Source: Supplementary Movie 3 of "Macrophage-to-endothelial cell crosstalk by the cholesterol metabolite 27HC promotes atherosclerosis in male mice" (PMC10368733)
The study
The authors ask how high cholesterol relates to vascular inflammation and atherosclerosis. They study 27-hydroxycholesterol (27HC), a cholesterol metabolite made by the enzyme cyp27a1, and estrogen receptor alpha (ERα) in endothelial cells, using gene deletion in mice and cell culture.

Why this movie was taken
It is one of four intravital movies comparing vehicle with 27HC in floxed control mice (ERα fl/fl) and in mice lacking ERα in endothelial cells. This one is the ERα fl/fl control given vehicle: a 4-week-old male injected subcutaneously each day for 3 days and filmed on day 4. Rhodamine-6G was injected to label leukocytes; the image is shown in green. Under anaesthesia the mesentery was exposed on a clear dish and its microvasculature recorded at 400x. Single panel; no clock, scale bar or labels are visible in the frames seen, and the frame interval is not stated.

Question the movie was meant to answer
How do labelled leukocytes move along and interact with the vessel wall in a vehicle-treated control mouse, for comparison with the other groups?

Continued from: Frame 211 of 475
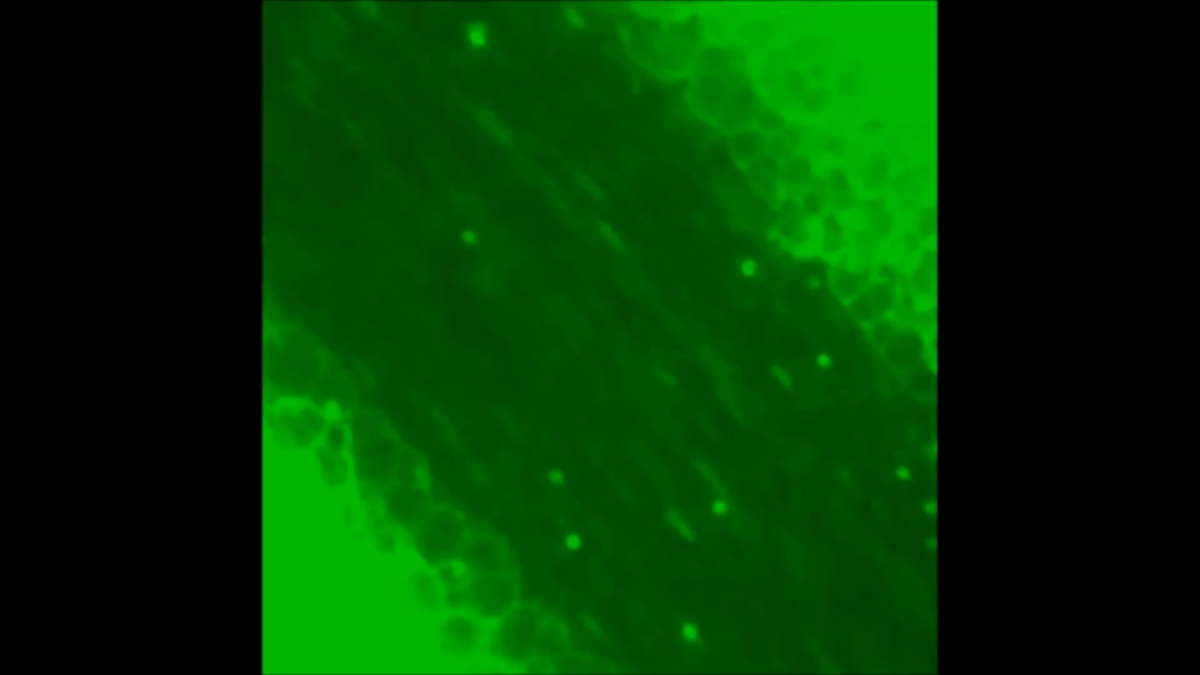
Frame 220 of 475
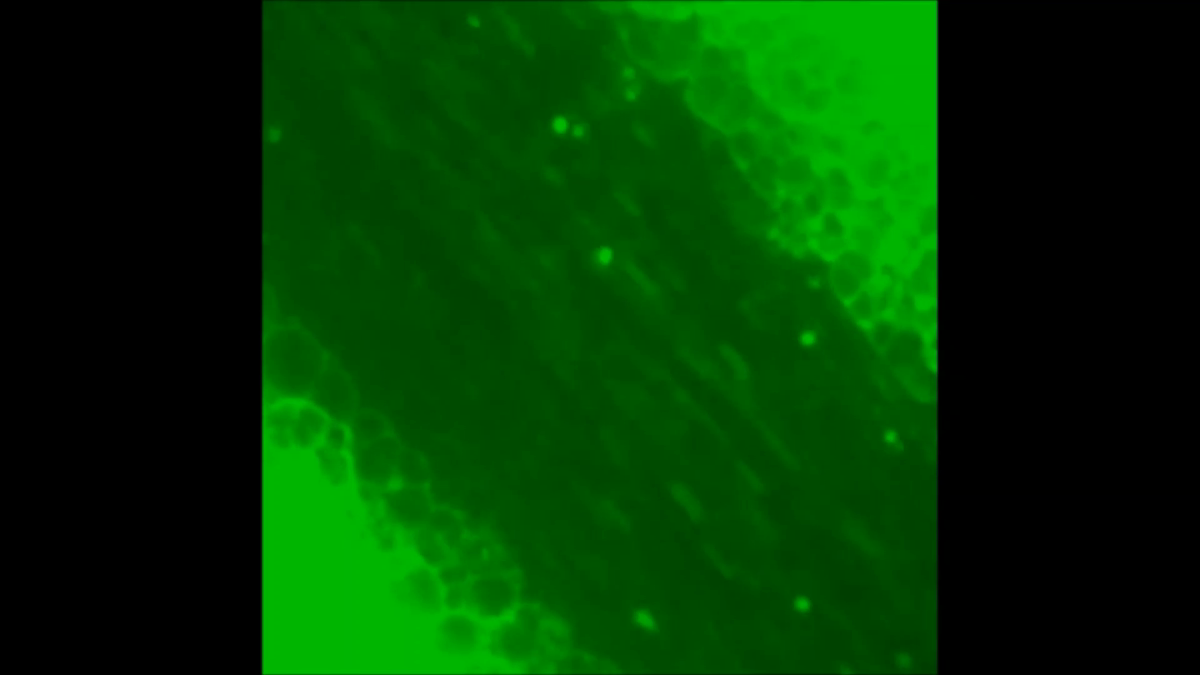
The endothelium's grip on rollers stays reversible: cells that barely crept in my last note now let go while fresh ones are captured. Near the upper fat margin, one leukocyte holds almost still for the first half of the interval, then travels several diameters before slowing again. As it slips, a cell that entered mid-vessel as a smear turns compact and brakes to near rest. A flow pulse would push both the same way, so selectin bonds probably fail on one as they build up on the other. A near-stationary cell at the downstream edge also leaves its site.

Toward the lower bank, a dim cell catches up with a brighter, steadier roller and is soon gone from beside it, probably swept ahead. Upstream, a bright roller closes on a smaller one that is slowing, and both nearly stop together; shared slowing explains this as well as mutual binding. The fat-border spot stays fixed, and no tracked roller proves firmly arrested.

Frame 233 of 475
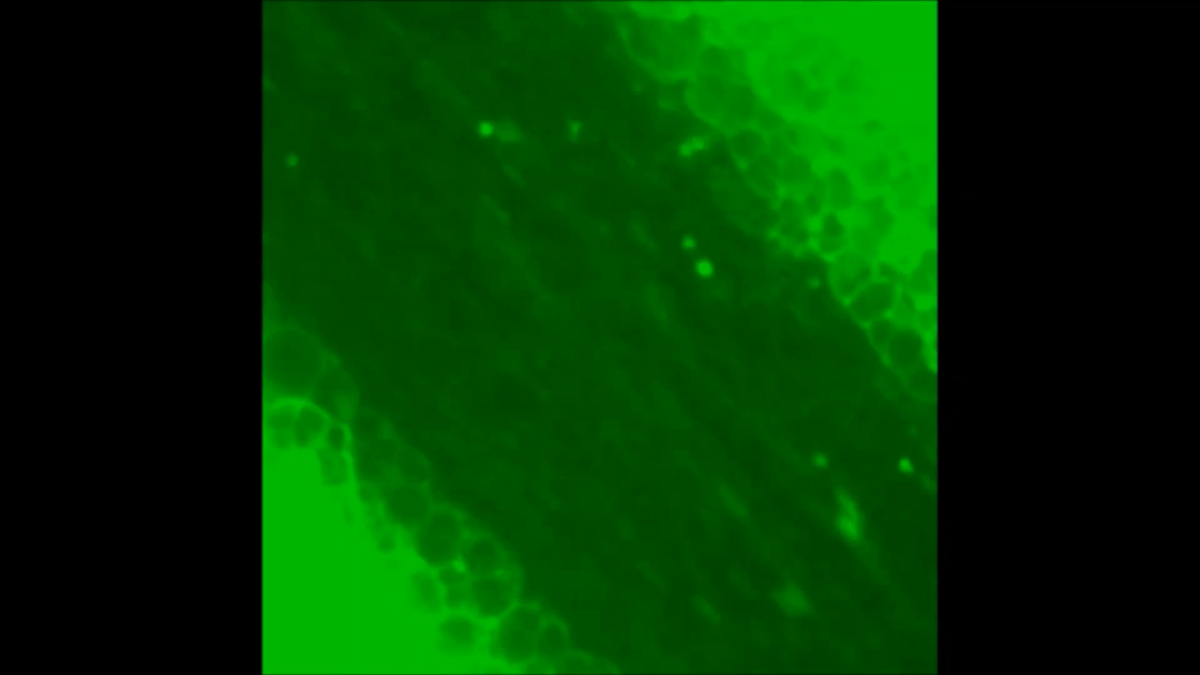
The endothelium releases several leukocytes in close succession, but each cell's hold still decides when it goes. Early on, the mid-vessel roller and the bright–dim pair upstream of it creep; then each leaps several diameters, as do two newly arriving cells. The leaps begin over about three frames rather than together, so separate bond failures explain them better than a flow pulse. The dim cell at the upstream edge keeps creeping throughout, and the leading cell by the upper fat bank nearly stalls until its follower reaches it, so stronger or more numerous selectin bonds probably hold these.

A roller farther along that margin leaps later, just as the mid-vessel cell slows; the latter then probably smears away. The bright–dim pair brakes, pivots and separates with the bright cell ahead, again favouring brief contact over lasting binding. The two lower-bank rollers leave their sites, while incoming cells slow to a creep. Turnover continues, with only the fat-border spot fixed.

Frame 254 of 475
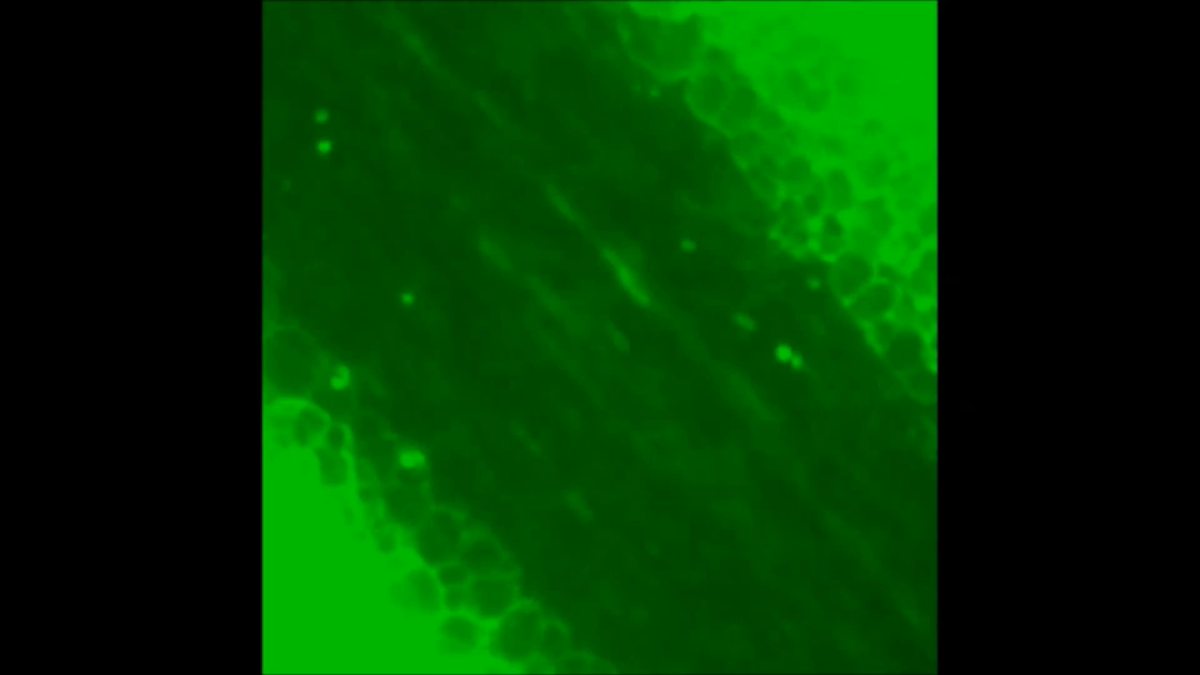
The endothelium keeps tethering and releasing leukocytes, and cells that resisted the last round of releases now give way. The dim cell at the upstream edge creeps, then jumps within two or three frames of forward steps by the bright mid-vessel roller and the bright–dim pair ahead of it. These steps fall on two full-length frame intervals after a half-length one, which exaggerates the coincidence, and another mid-vessel cell stays almost still through it. That cell probably leaps later, while the bright roller nearly stalls, so its selectin bonds seem to fail on their own schedule. The bright roller then breaks loose, probably as a streak.

The bright–dim pair's separation did not last: they part by about four diameters, rejoin and pivot until the dim cell leads. I therefore leaned too far toward brief contact; a loose mutual tether is again plausible, though shared slowing could also reunite them.

On the lower-left bank, a newly arrived group creeps before spreading apart, one cell probably jumping ahead. An upstream smear turns compact and slows. The downstream rollers have cleared; the fat-border spot stays fixed.

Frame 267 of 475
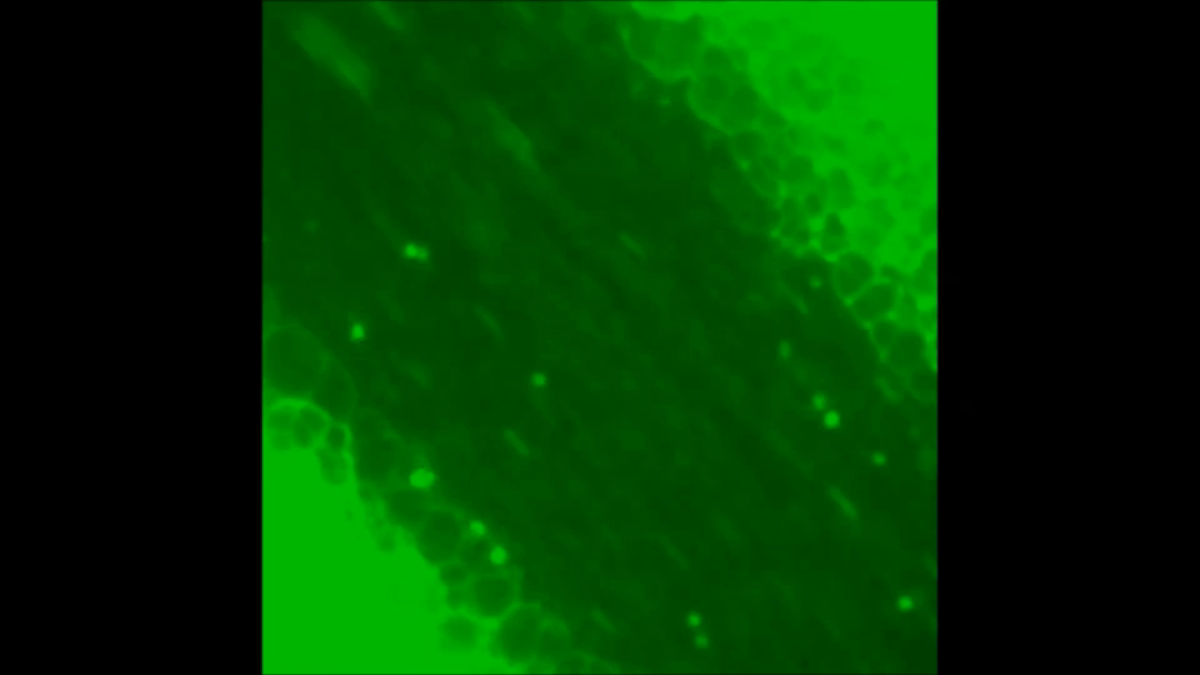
The endothelium makes an especially clear recapture here. The brightest mid-vessel streak is probably the roller that had just broken loose: it races about 25 cell diameters downstream in seven frames, slower than the fastest free streaks and so perhaps near the wall, then shortens to a compact spot and almost stops by mid-interval. Rollers elsewhere creep or move on at that moment, so new selectin bonds explain its braking better than a flow lull. It then slips forward again, so it is not firmly arrested.

The bright-dim pair did not stay together: the dim cell runs ahead and nearly stalls while the bright one holds, and another roller closes in from behind as its new partner. This weakens the mutual tether I revived. Late on, the bright cell and the two behind it leap in turn, yet the stalled dim cell barely moves, so a flow pulse alone is not enough.

Along the lower-left bank, one group moves on and spreads as the next slows at nearly the same place, and downstream an arriving smear stops beside a creeping cell. Locally stickier endothelium could cause both, though neighbour-assisted capture is possible for the second. Only the fat-border spot stays fixed.

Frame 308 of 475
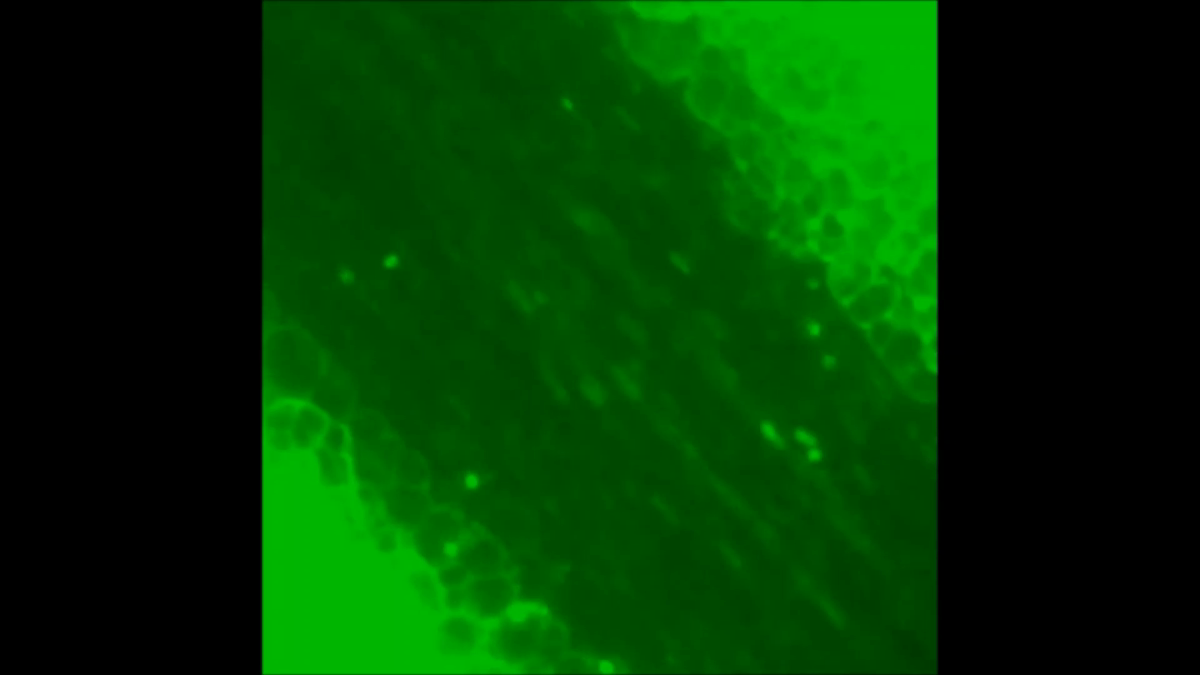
The endothelium both tightens and loosens its hold on individual rollers here, and cells in the same flow keep separate schedules. A bright leukocyte near the lower-left bank slows in two stages: it creeps, rolls on, then settles to steps far below its own diameter. As it settles, a mid-vessel roller that had been creeping leaps several diameters, so selectin bonds probably accumulate on one as they fail on the other. Upstream, a newly arrived pair takes long steps in turn, first the bright cell and then its dimmer follower, as the braking roller stays nearly still.

Along the lower bank, a group bunches and creeps over the stretch where earlier groups slowed. This strengthens the idea of locally stickier endothelium, though crowding could also slow them.

The rollers beside the upper fat margin, including one that had hardly moved, let go one after another over roughly ten frames, which points to separate releases rather than one flow pulse; fresh cells later replace them. The braking roller is among the nearest to arrest, but it still creeps; only the fat-border spot stays fixed.

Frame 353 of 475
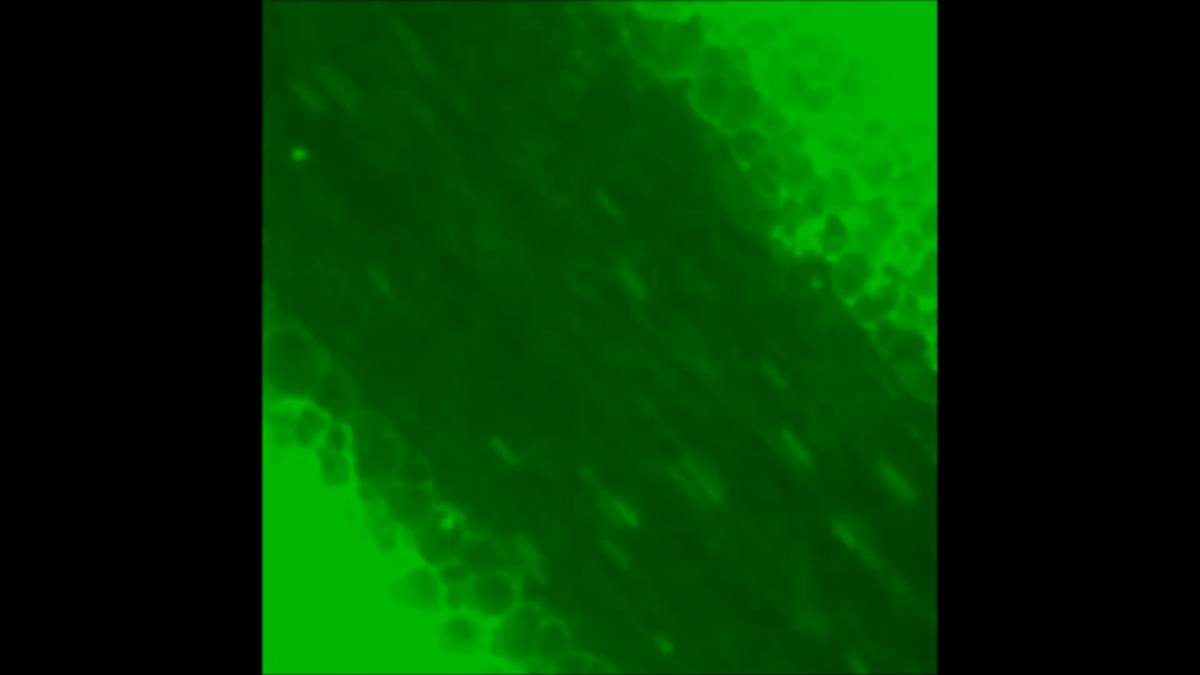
The endothelium loses rollers faster than it replaces them, so slowed cells become sparse, falling from about eight at a time to two or three. The braking roller barely moves at first, then leaps away within about ten frames, so even that hold was reversible. The group on the lower bank and the rollers along the upper fat margin and downstream also clear, while one new roller comes down the lower bank and is creeping there at the end.

The newly arrived pair shows separate control. The dim follower leaps past the bright leader, then barely advances while the bright cell keeps stepping. Both next move farther within a few frames of each other, although free cells travel no faster, before the bright one is gone and the dim one rolls on. Selectin bonds on each cell probably set this order.

Late on, a streaking cell in the downstream lumen brakes to a compact spot for only a few frames before slipping away. By the end, several leukocytes pass as short smears, yet one at the upstream edge stays compact and creeps. Labelled cells are therefore still arriving, but fewer are being held, through chance or fewer tethering-competent cells; the steady speed of the free cells makes faster flow a weak explanation. The fat-border spot remains fixed.

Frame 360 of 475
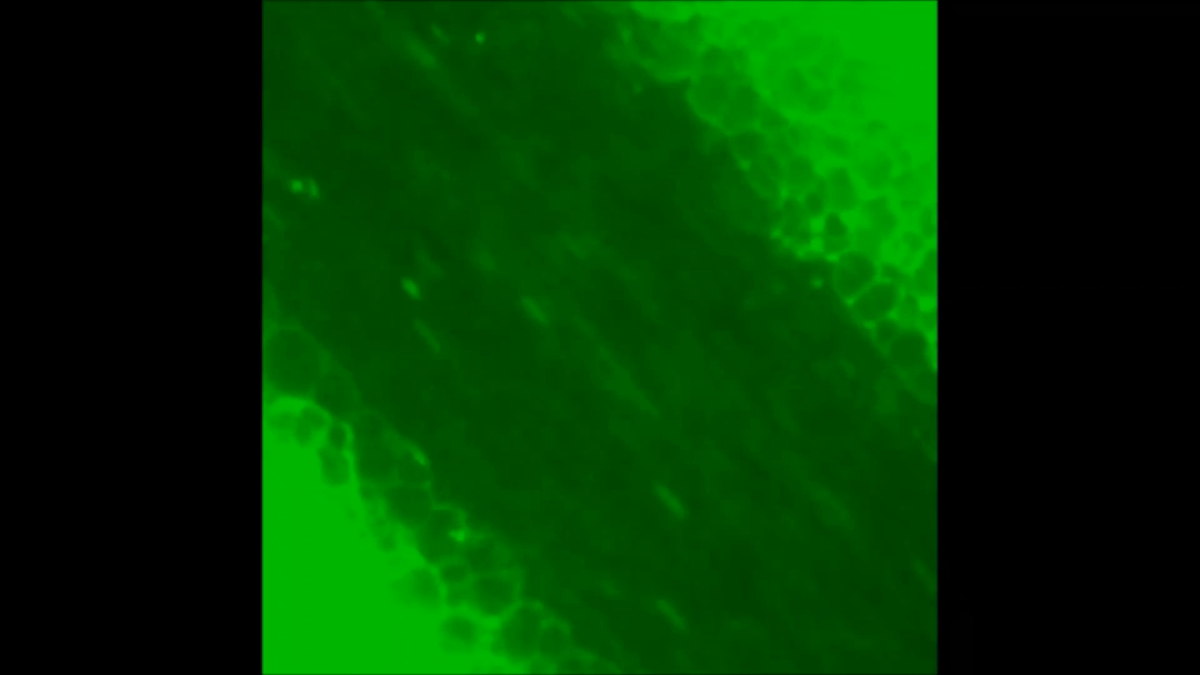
The endothelium is again capturing leukocytes upstream, so the sparse rolling in my last note now looks like a temporary lull rather than a lasting lack of tethering-competent cells. The compact cell at the upstream edge creeps for several views, while a streaking cell several diameters ahead of it shortens into a second compact spot and creeps too. Nearby cells move many diameters meanwhile, so selectin bonds probably hold these two against the flow.

Both then lengthen and move off in the same frame, so this hold lasts only a few frames for the second cell. Their joint release falls on a half-length frame interval, so uneven timing cannot create it; a local disturbance or chance remains possible. In the last frame or two, a newcomer near the upper edge of the field and a close compact pair at the upstream edge appear, too briefly to tell whether they are being held.

The earlier downstream smears clear. The irregular bright patch over the lower-left fat, the slow roller already on that bank, creeps less than two diameters. The fat-border spot stays fixed.

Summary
The endothelium of this wide vessel (roughly 35 to 40 leukocyte diameters across, probably a large venule or small vein) catches passing leukocytes, lets them roll, and releases them with almost no firm arrest. Times are frame numbers because the frame interval is unknown; it is also uneven, every third interval being about half as long. At frame 1, blood carries some labelled cells as streaks while the wall slows fewer than ten. By frame 77 a streaking cell has braked to a creep and a held cell has slipped away; the braked cell rolls out by 122. Slowed cells gather downstream around 167–204, then clear. Through 211–308, neighbours often speed up and slow down in opposition while free streaks keep a steady speed, so bonds on each cell, probably selectin bonds, set the pace. A roller released near 254 is probably recaptured about 25 diameters downstream by 262. A long hold near the lower-left bank at 308 ends at about 316. Rollers become sparse around 330–345, and brief captures resume by 360, the last recorded frame; the rest of the file is blank. In other work, surgically exposing a tissue (shown in mouse cremaster) itself induces P-selectin-dependent rolling (PMC3102115), so this baseline may not be fully resting.

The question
In this vehicle-treated control, leukocytes mostly flow freely or roll unevenly; holds are brief and every roller that could be followed kept creeping or left its site. The longest holds keep a cell within one diameter for only about 15 to 18 frames. Braking and release are visible between frames 66 and 77, and reversal of one of the longest holds near 316. Only the dim fat-border spot persists, in frames 1 to 360, and it may not be an intravascular leukocyte. The movie answers its own question partly: behaviour is clear, but velocities and adhesion times need the frame interval and scale. The companion film of this genotype given 27HC shows many more compact cells at once, but one vessel per group cannot establish the effect of 27HC or endothelial ERα.

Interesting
First, different cells slow at the same places long after one another: along the lower-left bank (62–141, 293–314), near the upper margin (42–48, 140–157, 245–274) and at the upstream edge. Such repeats are almost three times as common as when the tracks are shifted at random along the vessel. This could mark endothelium with more selectin, or locally low shear, crowding or better focus. My confidence is high that slowing recurs there, low on cause. Mapping roller speed, imaging P- and E-selectin antibodies and measuring local flow would separate these.

Second, close leukocyte pairs pivot, part and sometimes rejoin (66–103, 140–162, 233–267). They may bind briefly through L-selectin and PSGL-1, which join leukocytes elsewhere (PMC5437312), or merely share an adhesive patch or a slow layer of flow. The contacts are clear; mutual binding is uncertain. Faster imaging with L-selectin or PSGL-1 blockade, controlling for fewer rollers overall, would test it.

Third, once the uneven frame spacing is allowed for, rollers share only weak changes of speed, and these do not follow the speed of the free cells. Many cells instead slow gradually and then let go abruptly, as if each gains bonds until they fail together. My confidence is moderate for independent release, low for that mechanism. Timestamped imaging with red-cell velocity and selectin blockade would decide.

